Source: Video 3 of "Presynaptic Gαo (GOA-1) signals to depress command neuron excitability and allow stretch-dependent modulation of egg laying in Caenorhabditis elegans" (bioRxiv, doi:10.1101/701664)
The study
The authors change signalling by the G protein Gαo (gene goa-1) with mutants and transgenes, and measure calcium in egg-laying circuit cells and egg-laying behaviour. The HSNs are command neurons that synapse onto the vulval muscles.

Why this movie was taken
It is one of a set comparing HSN calcium in different genotypes. This adult is a goa-1(sa734) null mutant, moving freely between a coverslip and agar, recorded during an egg-laying active state. GCaMP5 (calcium reporter) and mCherry (reference) are expressed from the nlp-3 promoter. Colour shows the GCaMP5:mCherry ratio: blue low, red high (colour bar at right). The worm's body is in grey. One panel, after a title card. Caption: head at right, tail at left; the posture changes and the stage was moved by hand to follow the cell. Confocal recording at about 20 frames per second; playback speed not stated, no clock or scale bar seen in the supplied frames.

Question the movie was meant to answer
What is the pattern of HSN calcium activity over time in an animal without Gαo?

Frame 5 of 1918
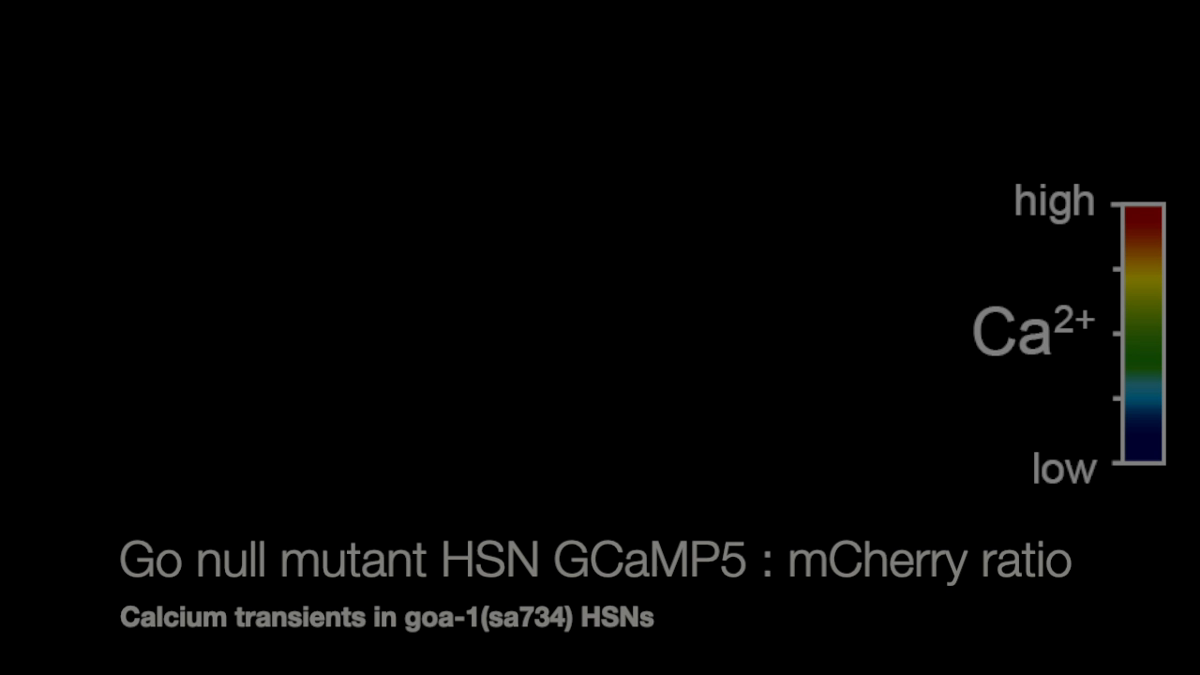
The HSNs are a left-right pair of command motor neurons near the midbody of the adult hermaphrodite, and each sends an axon to the vulva, where it synapses onto the vulval muscles. In earlier work on wild-type worms, HSN releases serotonin and NLP-3 neuropeptides that make those muscles excitable. The circuit alternates between inactive periods of many minutes and active states of a few minutes, in which HSN calcium transients cluster into bursts and eggs are laid.

Gαo normally holds this system back. It is activated by inhibitory receptors, and from other work its Gβγ subunits can open potassium channels or inhibit calcium channels, while Gαo signalling also opposes Gαq-driven transmitter release. This goa-1 null animal lacks that brake throughout its body, so any change in HSN firing could arise in HSN itself or in cells that feed back onto it. GCaMP5 reports calcium, and dividing by mCherry corrects for movement and focus as the worm crawls.

HSN's present state is unknown: only the fading title card and calcium scale are showing, with no worm or neuron yet. The question is whether HSN will fall silent between transients or keep firing; without Gαo, I would guess more frequent firing.

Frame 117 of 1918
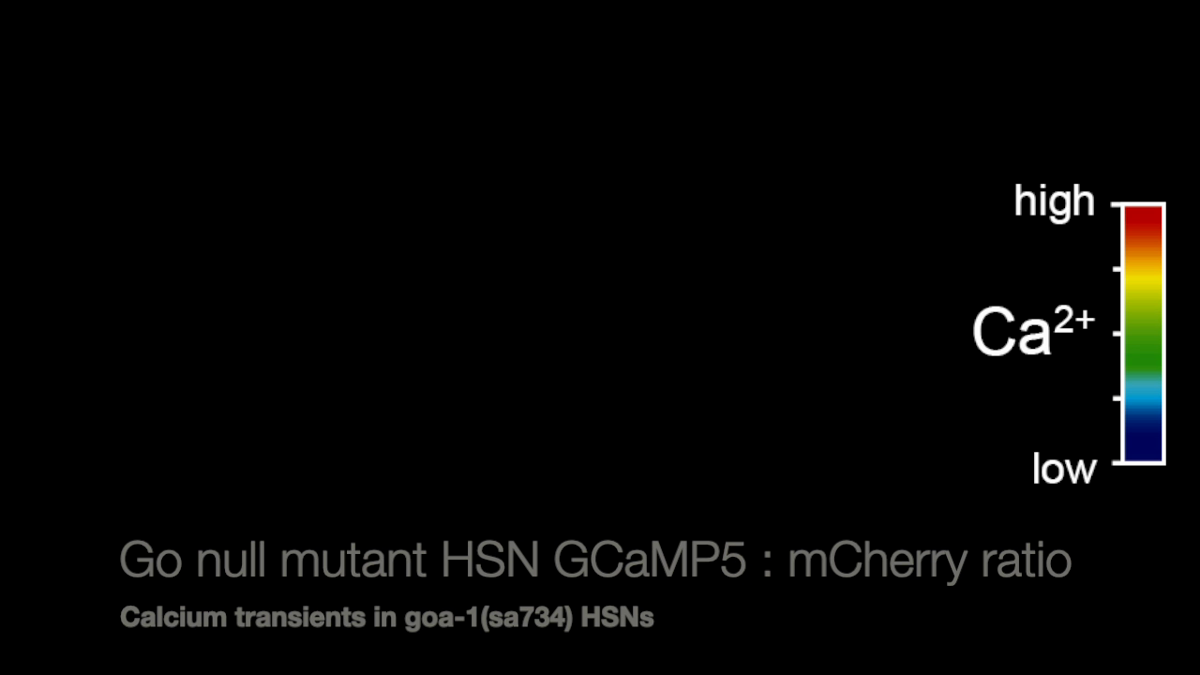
HSN's activity still cannot be read: neither the worm nor the neuron has appeared, and only the title is fading while the calcium scale stays on. This stretch therefore says nothing about firing in the goa-1 null, and the empty field must not be taken as a silent HSN.

When the cell does appear, the ratio will report calcium in relative terms, since the scale runs from low to high without concentrations. GCaMP5 also responds more slowly than membrane voltage, so each transient will probably stand for a group of electrical events and the calcium entry they cause, rather than for one spike. The useful signs will be how long HSN calcium stays low between transients and whether soma and presynaptic terminals at the vulva rise together.

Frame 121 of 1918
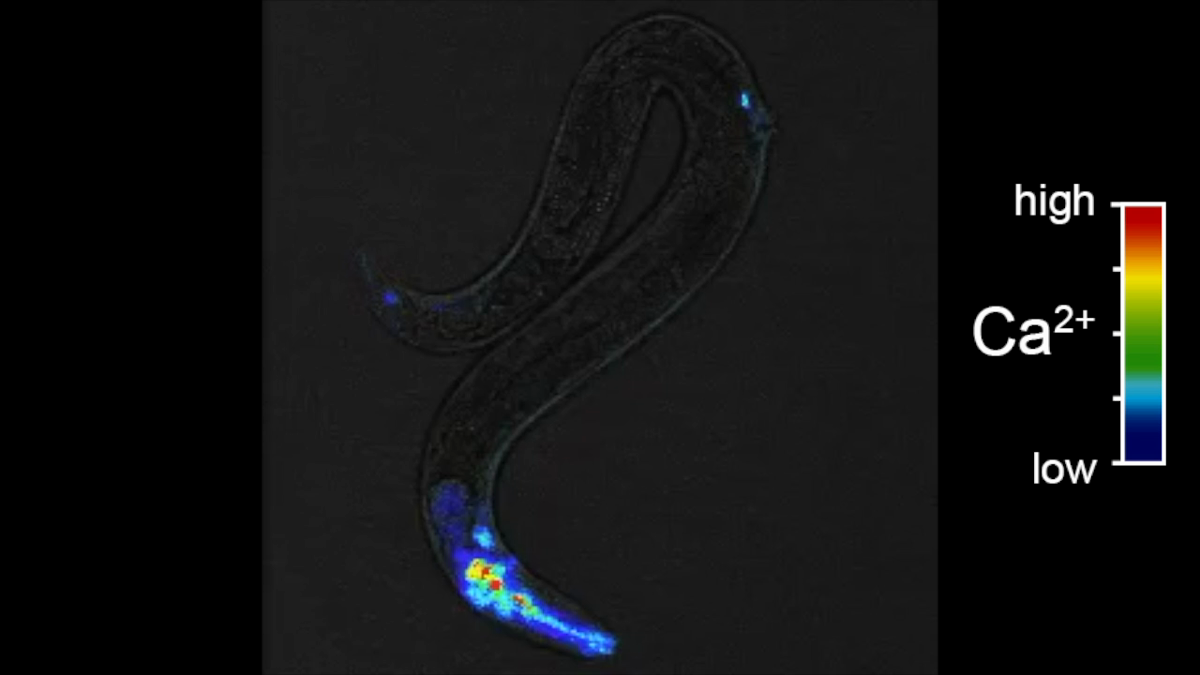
HSN comes into view at the low-to-middle part of its calcium range, so this goa-1 null begins the recording without a strong transient. Its soma is probably the small bright spot on the ventral side, just tailward of the vulva, which bulges slightly from the outer edge of the midbody bend. The presynaptic region at the vulva and a faint process running toward the head look lower still. The ratio barely differs over the first frames, so baseline and the gap between transients cannot be told apart yet.

The highest ratios are in head neurons, which also use the nlp-3 promoter. They are useful landmarks, but their ratios say nothing about egg laying, and resting calcium can differ between cell types. The deep whole-body bends fit the exaggerated locomotion known in goa-1 mutants, a reminder that the brake is missing in many circuits, though one posture proves little.

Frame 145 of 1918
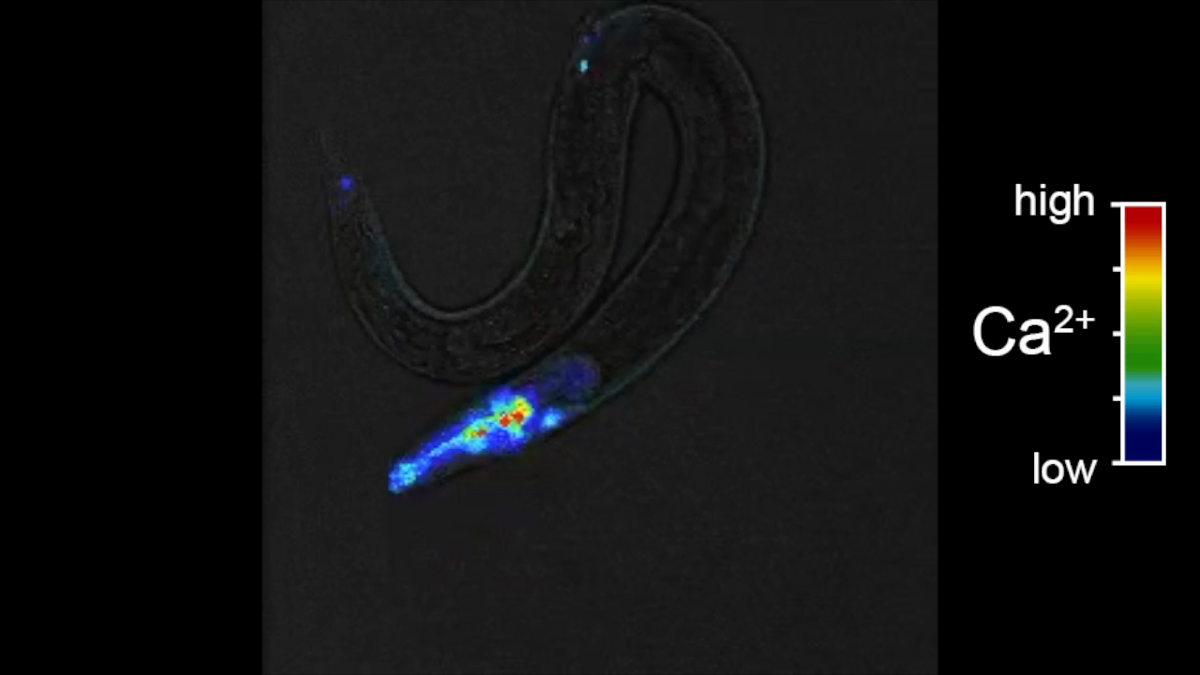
HSN stays quiet while the worm backs up, so this goa-1 null has gaps between transients and is not firing continuously. The soma holds the same low-to-middle calcium level in every view as it rounds the midbody bend, and the presynaptic region at the vulva stays as low or lower where it can be seen. No egg appears. The gap is still far too short to compare with wild type.

The worm is reversing: the midbody slides tailward through the bend, the tail leads, and the head is drawn back while swinging from side to side. This needs the backward-locomotion circuit driving body-wall muscle, and hyperactive movement with frequent reversals is known in goa-1 mutants. Because HSN does not rise with this movement, its ratio is probably little affected by bending or motion here. The head neurons also keep their high ratios, with only small flicker.

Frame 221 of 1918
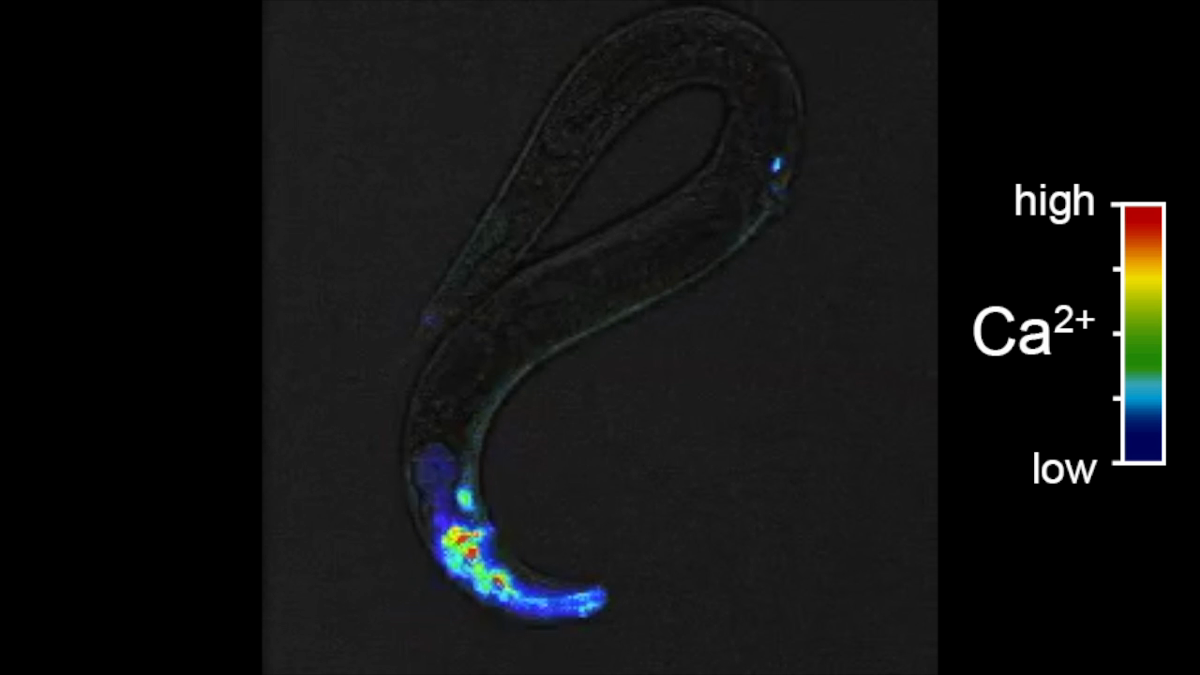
HSN remains between transients while the worm switches from backing up to crawling forward. The body now feeds headward through the midbody bend: HSN and the vulva round its apex and move onto the head-side limb while the tail is drawn in behind. HSN's soma sinks a little early on, from about 0.3 to 0.2 of the calcium scale, then holds there, although it skirts the edge of view at the turn. The small fall may be the tail of firing from before the recording, or a focus change. The presynaptic region at the vulva is still low. Neither the change of direction nor the bending drives a visible HSN transient, and no egg appears.

A head neuron does respond. One ventral cell beside the rear of the pharynx climbs from low-to-middle calcium to an upper-range peak during the forward run, then partly falls, while HSN does not rise. This cell is probably firing with locomotion or sensory input, but one coincidence cannot show which. Its separate timing argues against a body-wide ratio artefact and shows that losing Gαo does not make all nlp-3 cells fire together.

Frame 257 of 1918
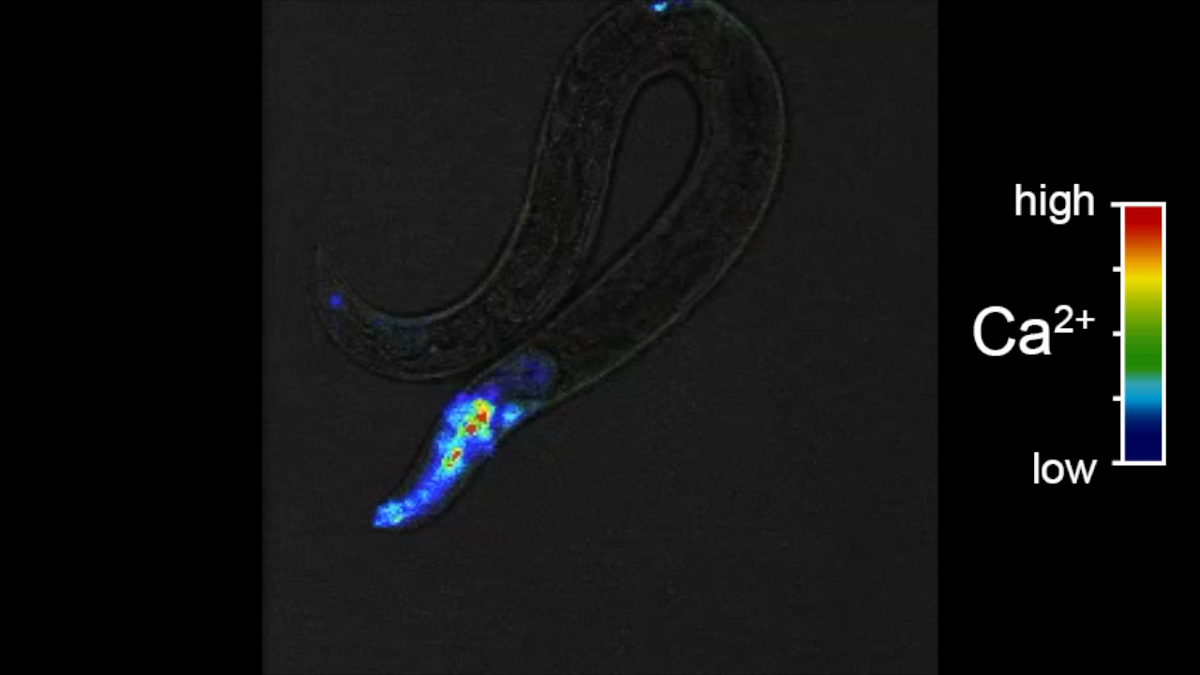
HSN stays between transients as the worm reverses again. The animal finishes its forward run, with the vulva and tail still advancing at first. It then backs up, the tail pushing out past the head while HSN and the vulva slide back to the apex of the midbody bend. HSN's soma keeps its low-to-middle calcium, apart from a small dip no larger than flicker, and the vulval presynaptic region is low where visible. No egg appears. HSN has now stayed quiet through two reversals and the forward run between them, so locomotion circuits can switch direction without recruiting it, even without Gαo.

The ventral cell beside the pharynx completes its transient, falling back to low-to-middle calcium. Its decline began during the forward run, so the reversal did not start it; calcium clearance after the cell stopped firing, smoothed by GCaMP5's slow decay, is the likelier cause. This also shows that the reporter can register a rise and fall in this animal, making HSN's flat ratio more credible as real quiet.

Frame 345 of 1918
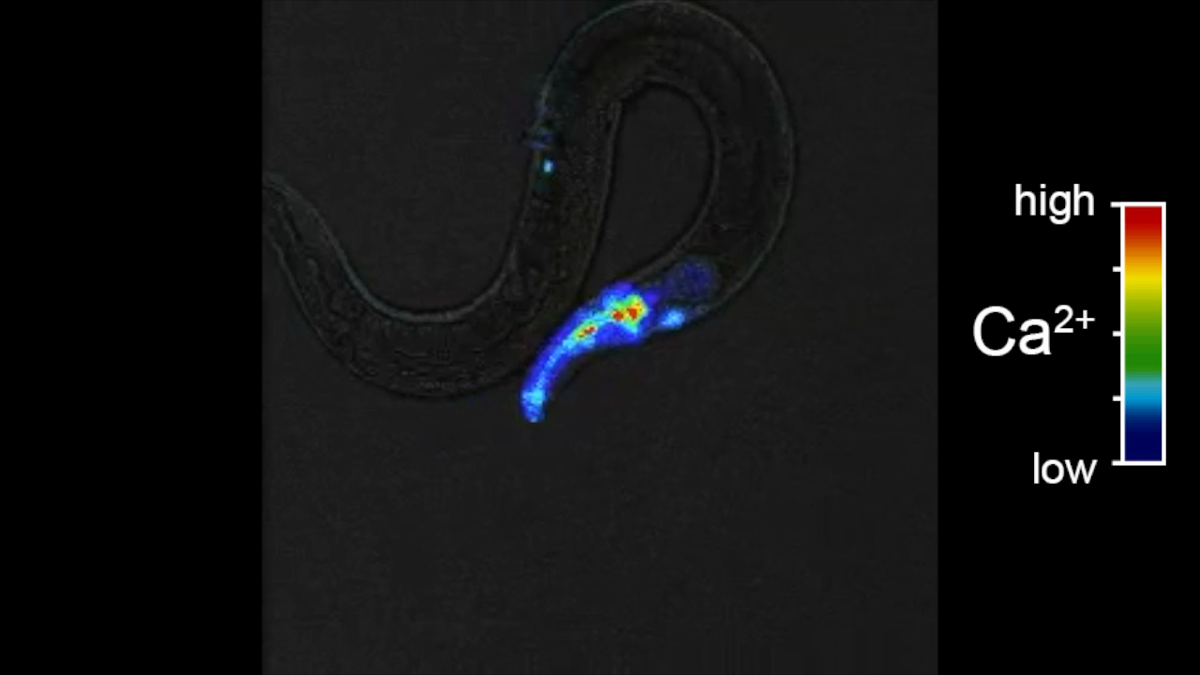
HSN stays between transients while the worm rocks back and forth. The animal finishes its reversal, makes a short forward run that carries HSN and the vulva over the apex of the midbody bend, then backs up again, drawing both well down the tail-side limb as the tail leaves view. Rapid switching like this fits the hyperactive movement known in goa-1 mutants. HSN's soma keeps its low-to-middle calcium in each position. The vulval presynaptic region, now clearer just headward of it, is still low, so soma and terminals are quiet together. No egg appears, and stretching and bending of the vulval region evidently do not trigger firing at this point.

The ventral cell beside the pharynx shows only small flicker, with no transient during this forward run. That weakens forward crawling alone as the cause of its earlier peak, although this run was shorter.

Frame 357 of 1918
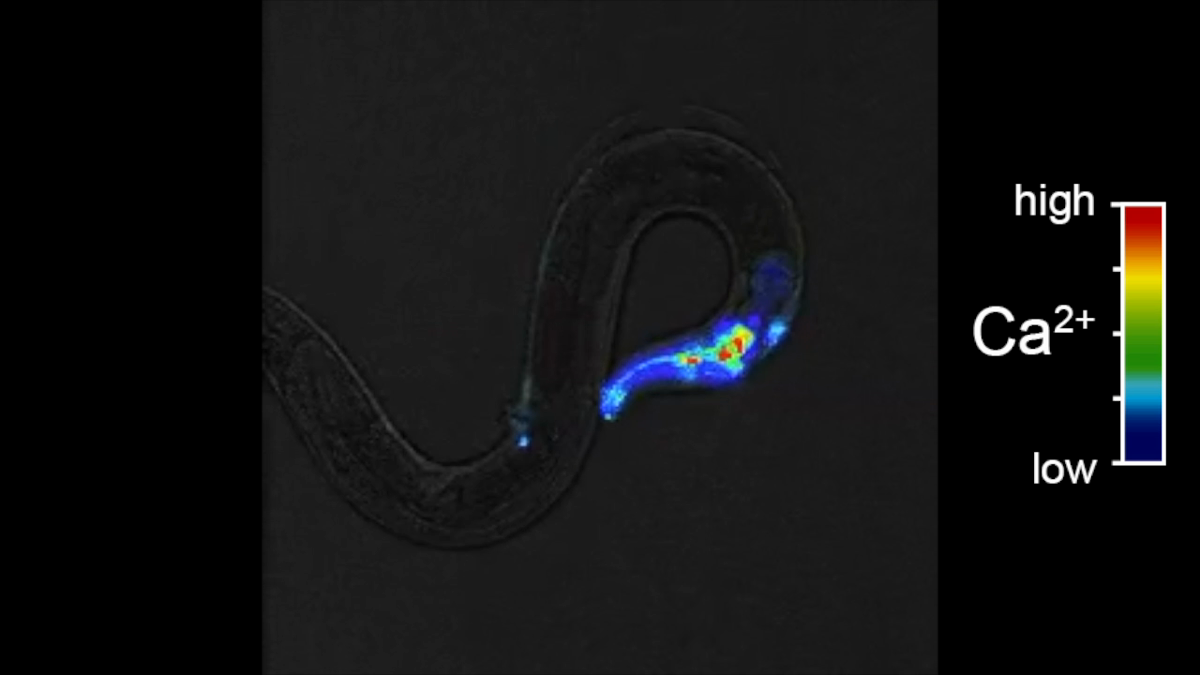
HSN stays between transients as the worm keeps backing up. The reversal carries the vulva and HSN farther down the tail-side limb and into the start of the next bend. The ventral side around the vulva was on the outer, stretched edge at the midbody bend's apex; it is now entering the inner, shortened edge, where the neighbouring ventral body-wall muscles are probably contracting. HSN's soma holds its low-to-middle calcium through this change, and the presynaptic region at the vulva and the faint process running headward from it remain low. HSN's quiet therefore does not seem to depend on which way the vulval region is bent, and no egg appears.

The head is drawn back along the curve while the ventral cell beside the pharynx shows only small flicker. The backward-locomotion circuit is evidently still active, without recruiting either HSN or that cell. This only lengthens the quiet gap; its full length is still unknown.

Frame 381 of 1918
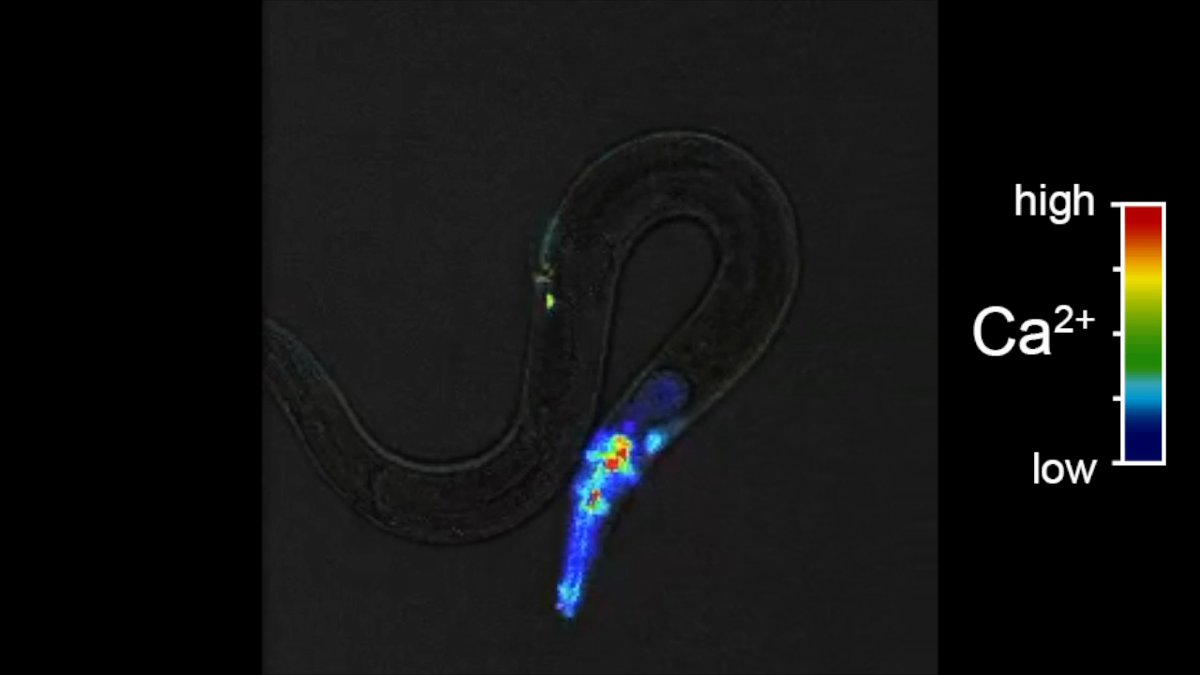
HSN fires its first clear transient of the recording, ending the quiet gap. Its soma leaves the low-to-middle calcium level abruptly, then climbs more slowly past the middle of the scale and is still elevated. The presynaptic region at the vulva rises in the same step, with some points as high as the soma or higher, and the process running headward also brightens. Excitation has probably spread through the neuron, opening voltage-gated calcium channels in soma and terminals and favouring transmitter release onto the vulval muscles. No egg appears, so release and muscle response remain unseen.

The rise starts as the worm stops reversing and moves forward, carrying the vulva out of the ventral bend. In other work, HSN calcium peaks go with forward movement, and stimulating HSN speeds forward crawling through its neuropeptides, with AVF interneurons implicated in the coordination [PMC10081309]. Earlier forward runs here occurred without HSN firing, so the link may be chance. The ventral pharyngeal cell shows no comparable rise, arguing against a global artefact.

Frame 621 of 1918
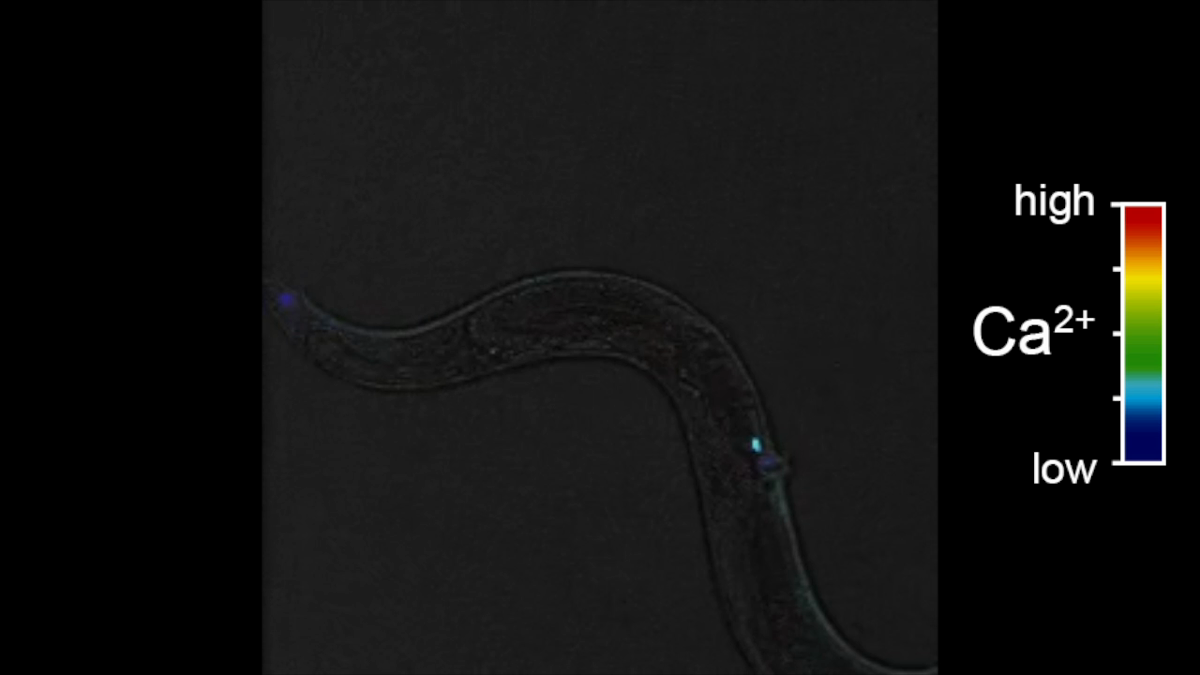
HSN's first transient passes its peak but does not end. Its soma reaches about 0.6 of the scale, falls, makes two weaker peaks near 0.5, and then settles onto a long shoulder near 0.33. Apart from a brief dip midway, it holds that shoulder to the end of the stretch, well above the 0.2 it showed before firing. The repeated peaks look like overlapping bursts of excitation, and the shoulder is probably continued weaker activity, because slow reporter decay alone should keep sinking. The scale resolves this range poorly, so a slow decline within it could be hidden.

The presynaptic region at the vulva is back near rest by about halfway, while the soma is still raised. Terminals are thin, with more membrane for their volume, so pumps and exchangers may clear calcium faster there, or weak excitation may no longer invade them, although focus may contribute. No egg appears, so this transient did not visibly trigger expulsion. The worm now crawls steadily forward, its bends travelling tailward past the vulva, while HSN stays raised. This fits HSN activity accompanying forward movement, without proving a cause. The head leaves view, removing its neurons as a comparison.

